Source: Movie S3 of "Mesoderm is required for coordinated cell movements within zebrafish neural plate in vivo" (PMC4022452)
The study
The authors use live confocal imaging of zebrafish embryos to ask what part the mesoderm, the tissue normally lying beneath the neural plate, plays in neural cell movements during neurulation. They compare wild-type embryos with maternal-zygotic one-eyed pinhead (MZoep) mutants, which lack Nodal signalling and head mesoderm.

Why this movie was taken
It follows individual nuclei in an MZoep neural plate, for comparison with wild type. Single panel, transverse plane, left-hand side of the neural plate ("np") at hindbrain level. Nuclei are white/grey; the exact nuclear label is not stated for this movie (the study used H2A-GFP or H2B-RFP). The arrow marks the embryonic midline. Dots were added by the authors: blue, numbered 1 to 12, are nuclei chosen at the superficial surface in the first frame; red and green are other nuclei marked in later frames. Ten frames; the methods give 5-minute intervals in general, and this stage is described as about 10.5 to 11.5 hours post fertilization. No clock or scale bar.

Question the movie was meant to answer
How do the marked nuclei move over time, relative to the midline and within the depth of the neural plate, in an embryo lacking head mesoderm?

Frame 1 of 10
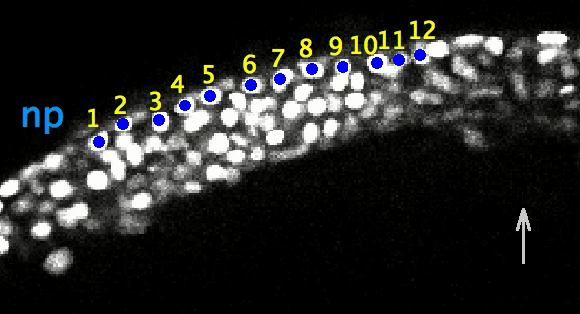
This is the left hindbrain neural plate of a zebrafish embryo, a sheet of neural progenitors that must narrow and fold into a solid keel. In wild-type embryos, plate cells converge toward the midline and move inward there, carrying superficial cells into the depth of the tissue. Mesoderm normally lies between the plate and the yolk and could provide matrix, adhesion or traction that keeps these movements orderly. MZoep embryos cannot respond to Nodal and lack head mesoderm, so the movie asks whether superficial cells still converge and whether they hold their depth until they reach the midline.

The plate is still a broad, gently arched sheet, with nuclei stacked several deep and no keel-like inward bulge at the midline. Nuclei 1 to 12 form a nearly continuous superficial row, from far lateral (1) to nearest the midline (12), so their order and depth can serve as a baseline. Little labelled tissue separates the plate from the dark region below, probably yolk, which fits the missing mesoderm; the few flattened or isolated deep nuclei could be residual mesendoderm or yolk syncytial nuclei. Nuclei report cell position only indirectly, because they can also shift within elongated cells, and one frame cannot show movement.

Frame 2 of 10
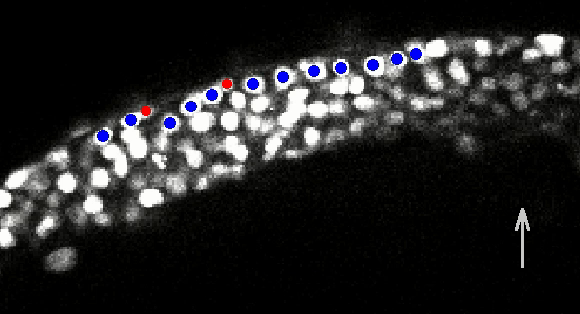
Lateral plate cells have begun to converge while medial ones have not, so the sheet is shortening unevenly. Nuclei 1 to 4 shift toward the midline, with 3 going furthest at a little under one nuclear diameter. Nuclei 5 to 8 barely advance, and 9 to 12 hold still or slip slightly away from the midline, although that small reversal could be drift. The order of the row is intact, and no keel-like bulge has formed at the midline.

Nucleus 3 now sits slightly deeper relative to 2 and 4, and a newly marked nucleus (red) lies superficially between 2 and 3, with another between 5 and 6. These may be cells intercalating into the surface layer, which would mean depth is not strictly held far from the midline. However, faint nuclei were already near both sites, so nuclei entering the optical plane are an equally good explanation. One interval cannot separate cell rearrangement from nuclei shifting within elongated cells.

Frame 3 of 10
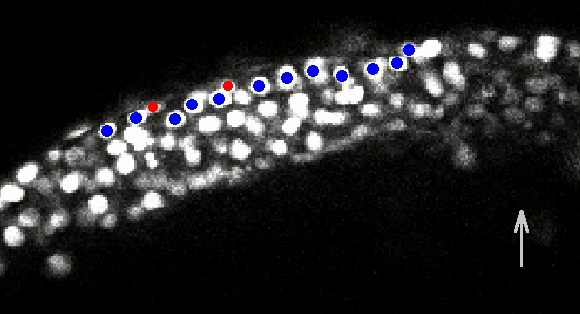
The plate keeps converging from its lateral side, but its superficial row is starting to lose its single-file arrangement. Nuclei 1 to 3 and 5 to 7 advance toward the midline by about a quarter to half a nuclear diameter, whereas 8 to 11 make almost no headway. Nucleus 12 slips back by about half a diameter, as does its medial neighbour. Because other medial nuclei also shift laterally, though less, tissue drift may contribute, but 10 and 11 do not share it.

Depth is changing too. Nucleus 9 drops about half a diameter below 8, while 12 rises and crowds over 11. Nuclei in the layers beneath 9 to 12 descend by about as much as 9 does, and the deep face of the plate drops with them, so 9 may be carried down as the medial plate thickens. Nucleus 5 slides beneath the red-marked nucleus ahead of it, and both red nuclei stay superficial. Their persistence makes intercalation into the surface more plausible, without excluding entry from another optical plane or nuclei shifting within elongated cells. No midline keel is evident, so 9 is sinking well short of where inward movement would be expected.

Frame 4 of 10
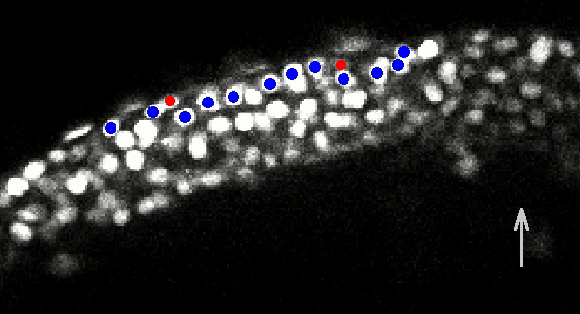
Lateral convergence continues and now compresses the plate against a medial region that barely moves. Nuclei 2 to 6 advance by roughly two-thirds to one nuclear diameter, whereas 7 to 11 gain little and 12 slips back again, ending above 11. Unmarked nuclei beneath 2 to 6 also move medially, often by slightly less, so convergence involves the depth of the tissue and not just its surface row. Nucleus 1 lags, opening a gap behind 2.

Nucleus 9 sinks further below 8, and a newly marked nucleus (red) occupies the surface directly above it. This probably reflects exchange between depths well before the midline, where no keel is evident. Nucleus 3 stays beneath its superficial neighbours without sinking further. However, the red-marked nucleus over 5 is no longer marked or identifiable there, and 5 is back at the surface, which weakens my earlier inference that its persistence favoured stable intercalation. Movement through the optical plane could explain both its loss and the new arrival.

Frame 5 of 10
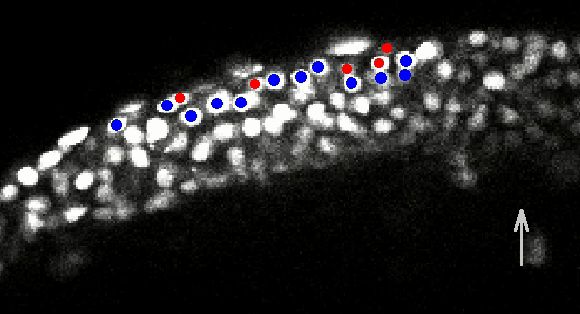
Superficial cells are now losing their place at the surface at several points along the plate, while the midline still shows no keel. Nuclei 11 and 12 each drop by more than half a nuclear diameter, and 10 and 5 sink less. The bright nucleus just medial to 12 holds its depth, so the surface is not sinking as a whole, but nuclei in the layers beneath 9 to 12 descend by about half a diameter too. The medial plate is therefore thickening, and part of this sinking is shared with the cells below. Nuclei 11 and 12 remain roughly eight nuclear diameters from the midline, well short of where inward movement would be expected.

Red-marked nuclei now overlie these sites: two above 10 and one superficial between 5 and 6. The latter may be the one lost in the last frame, so its disappearance may have been temporary. The pair at 9 persists, with both nuclei advancing together, which favours lasting exchange between depths. Neighbours probably intercalate without being held in their layers, though entry from adjacent planes remains possible.

Convergence continues unevenly: 2 gains about one diameter, 4, 5, 7 and 9 roughly half, and 12 stops slipping back.

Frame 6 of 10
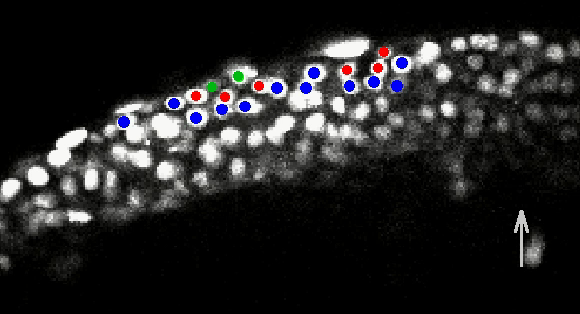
Superficial cells are now leaving the surface along much of the marked row, far from a midline that still shows no keel. Nucleus 7 sinks about three-quarters of a diameter and tucks beneath 8, while nuclei in the layers below 4 to 8 descend by about half a diameter, so part of its sinking is shared with the cells below. Nucleus 11 drops nearly as far while 12 above it barely moves, so their separation reflects relative displacement rather than tissue drift. In contrast, 10 and the nuclei above it sink together, which could be local tissue movement.

Laterally, the red-marked nucleus beside 2 advances by over one diameter, twice as far as 2, and now overlies 3. Another marked nucleus sits above 4, with two green-marked ones more superficial still; one lies in a bright, flattened signal that could be enveloping layer. Neighbours are probably sliding past one another between depths, although arrivals from adjacent planes remain possible.

Nuclei 1 to 7 still converge by a quarter to half a diameter, but 10 and 11 retreat by about half and 12 slips back again, so its pause was brief. Surface nuclei nearer the midline and the enveloping layer above 8 to 10 also slip laterally, by less, so some of this retreat is shared.

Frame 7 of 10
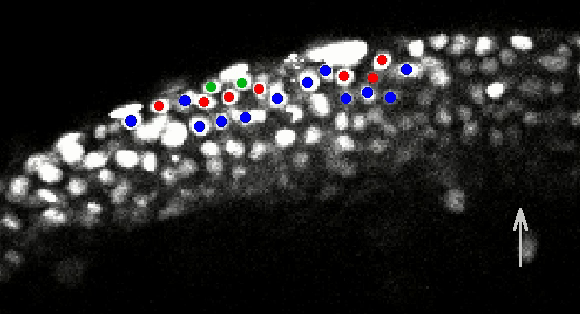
The plate is now thickening along the marked row while its outer surface holds, so superficial cells are being buried without reaching a midline that still shows no keel. The deep face drops by about one nuclear diameter beneath 4 to 12, and unmarked nuclei in the lower layers descend by roughly three-quarters of one. Nuclei 3 to 6 drop by a similar amount, so they sink with the cells below rather than past them. The marked nuclei above 4 and 5 hardly sink, so the vertical gaps widen, as if cells were being added to the upper layers. A further red-marked nucleus, between 1 and 2, may be another arrival, although entry from adjacent planes remains possible.

Nuclei 9 to 11 sink and slip laterally, but their superficial neighbours partly share this, so some of it is tissue movement. Nucleus 7 rises a little as 8 moves ahead, so its earlier descent was not a steady inward movement.

Convergence falters only within the row. Nuclei 1, 2 and 8 advance by half to just over three-quarters of a diameter and 12 by less, while 4 to 7 stall; unmarked cells lateral to 1 still move in by about 0.6. The green-marked nucleus I thought might be enveloping layer now lies rounded beneath the flattened signal, so it is probably a plate cell.

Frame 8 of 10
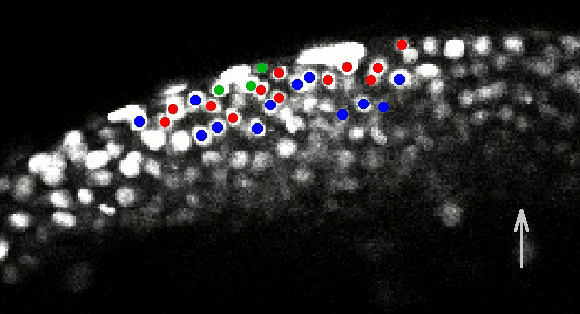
The plate thickens again and the marked row shortens, because lateral cells keep moving in while tissue around the midline shifts the other way. Nuclei 1 and 2 advance by half to two-thirds of a nuclear diameter, while 6 to 12 slip laterally. Surface nuclei at and beyond the midline slip by about a third to two-thirds of a diameter in the same direction, so much of this retreat is shared drift. Nucleus 8 retreats a full diameter, more than they do; its last advance was transient. Nucleus 5 appears to advance by three-quarters of a diameter and sink beneath 6, but an unmarked nucleus lay just ahead of it, so its identity here is uncertain. Several red-marked nuclei are now stacked around 6.

Superficial cells are buried further. Nuclei 9 to 11 drop by two-thirds to just over one diameter, while the nuclei beneath them and the deep face of the plate descend by about 0.8 to one. The marked neighbours just above 10 sink less, so the layers separate above 9 to 11 rather than these cells passing those below. A newly marked nucleus lies above 12. Cells probably intercalate into the upper layers, perhaps under crowding, though some newcomers may have entered from adjacent planes. The midline still shows no keel.

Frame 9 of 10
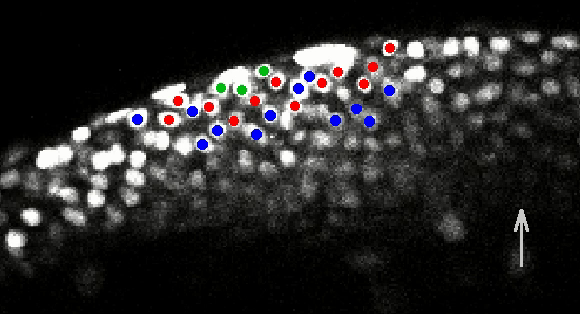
The marked row has stalled while cells lateral to it keep converging and the plate goes on thickening. Nuclei 1 to 8 barely shift sideways, but unmarked cells lateral to 1 move in by about 0.6 of a nuclear diameter. Nuclei 9 to 12 slip laterally by half to one diameter. Surface nuclei nearer the midline, those just beyond it and the enveloping layer above 8 and 9 slip by a similar amount, so medial tissue moves as a group. Because lateral cells move the opposite way, this is not whole-field drift.

Nuclei 2, 3, 6 and 12 sink by about two-thirds to three-quarters of a diameter and 11 by a full one, ending below 10. Lower-layer nuclei and the deep face descend by roughly half to one diameter, so much of this descent is shared. Neighbours also separate: the red-marked nucleus just lateral to 2 rises as 2 sinks, reversing their depth order, and another, already medial to 6, appears to move on by about one diameter. Cells probably keep exchanging neighbours without a stable superficial layer, although nuclear movement within cells could contribute. Loss of surface position therefore does not depend on progress toward the midline, where there is still no keel.

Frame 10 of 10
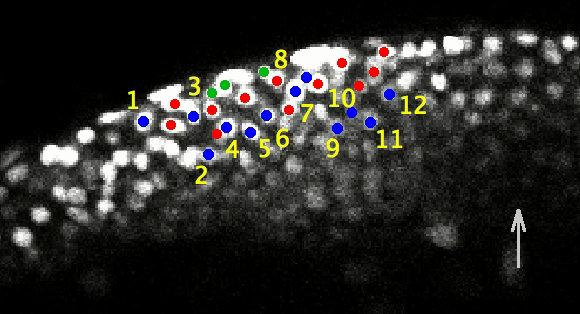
Lateral cells resume convergence and rearrange, but the plate still forms no keel. Relative to the midline, 1, 3 and 4 advance by about two-thirds to nearly one nuclear diameter and 2 by less, while 5 to 8 and 10 make little headway. The midline itself is placed slightly closer in this frame, which accounts for about 0.2 of these gains. Nucleus 3 sinks by about two-thirds of a diameter and 9 by half, while 4 and 5 rise slightly, so depth changes are not coordinated. Nucleus 4 appears to slip medially past a red-marked neighbour that drops and retreats. The brighter nucleus keeps the mark of 4, which favours neighbour exchange, but by position alone a swap of marks would fit better.

The numbers now printed call the deeper lateral nucleus 2 and the shallower one 3. Followed step by step, the deeper is 3 and the shallower 2, so the printed labels are probably exchanged and neither has overtaken the other.

The initial superficial row is now scattered over several depths, with 12 still about nine diameters from the midline. Without head mesoderm, cells converge but do not hold their layer or move inward at the midline. This fits mesoderm organising these movements, though lost Nodal signalling within the neural tissue could also contribute; Nodal-deficient neuroectoderm shows weaker convergence behaviours, partly cell-autonomously [PMC7250581].

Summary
Neural plate cells normally converge on the midline and move inward there, deepening the most medial plate into a keel [PMC6372647]. In this MZoep hindbrain, convergence began laterally within 5 minutes. Over about 45 minutes (assuming 5-minute intervals), nuclei 1 to 5 advanced roughly three to five nuclear diameters and 6 and 7 about one and a half. Nuclei 8 and 9 made no net progress, and 10 to 12 ended about one and a half diameters further from the marked midline. The marked row shortened by about a quarter.

Depth changed from about 10 minutes, when 9 dropped below 8, and the row had broken up by 20 to 30 minutes. By 45 minutes, 9 to 11 lay about three and a half to four diameters deeper, while 7 and 8 stayed within about one diameter of their starting depth. Meanwhile the plate nearly doubled in thickness beneath 8 to 12, fastest from about 25 minutes, with its outer surface level. Nuclei beneath 9 to 12 descended about as far as 9 to 12 did, while other marked nuclei came to lie above them. Burial therefore looks more like addition of cells above a descending column than marked cells sinking through the plate. No keel appeared at the midline. Absent mesoderm could remove cues for ordered movement, but this movie does not test that mechanism.

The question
The movie answers partly. Lateral nuclei converge but medial ones do not (frames 1, 6 and 10), so progress toward the midline is uneven. The retreat of 10 to 12 is mostly shared: surface nuclei at and beyond the midline arrow drift the same way through most of the movie, and one crosses it, so it is not evidence that these cells migrate outward. Depth is not maintained: 9 leaves the surface row by frame 3, 9 to 11 are clearly buried by frame 8, and the row is scattered by frame 10, with 12 still nearly nine diameters from the midline. Burial therefore occurs without midline arrival.

In the wild-type companion movie, at anterior spinal cord level, superficial plate nuclei advance far at steady spacing above the mesoderm, and the enveloping layer hardly moves. A later hindbrain comparison shows a midline wedge in wild type and a thick dome without one in MZoep.

Single-plane imaging cannot exclude nuclei crossing the plane or shifting within cells. Continuous positions suggest that the final labels 2 and 3 are exchanged; 5 between frames 7 and 8, and 4 between frames 9 and 10, are also uncertain. Mesoderm loss cannot be separated here from loss of Nodal signalling in the neural tissue itself, which also contributes to its convergence [PMC7250581].

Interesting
1. The marked nuclei keep their mediolateral order when followed step by step, while their depths scramble. Exchange may be mainly between layers, with neighbours wedging in from above or below. I am moderately confident; three-dimensional tracking with a membrane label would distinguish this from nuclear migration within cells.

2. The plate thickens broadly rather than at the midline: by about 1.6 times beneath 5 to 7 and nearly twofold beneath 8 to 12, but only by about a fifth beneath 1 to 3. Cells may pile up where lateral convergence meets medial tissue that is not converging. I am fairly confident of the thickening and less so of its cause; volume and cell counts in MZoep and wild type would test this.

3. An isolated deep nucleus, possibly yolk syncytial, stays near the deep face and descends about six to seven diameters as the plate thickens. It also slips laterally, as does a large flattened superficial nucleus, probably enveloping layer, after frame 5. Layers above and below the plate thus share the drift of 10 to 12, which suggests rotation of the embryo, an imprecise midline or mechanical coupling. Confidence in the shared drift is good, but in its cause low; both sides of the embryo and fixed landmarks would be needed.

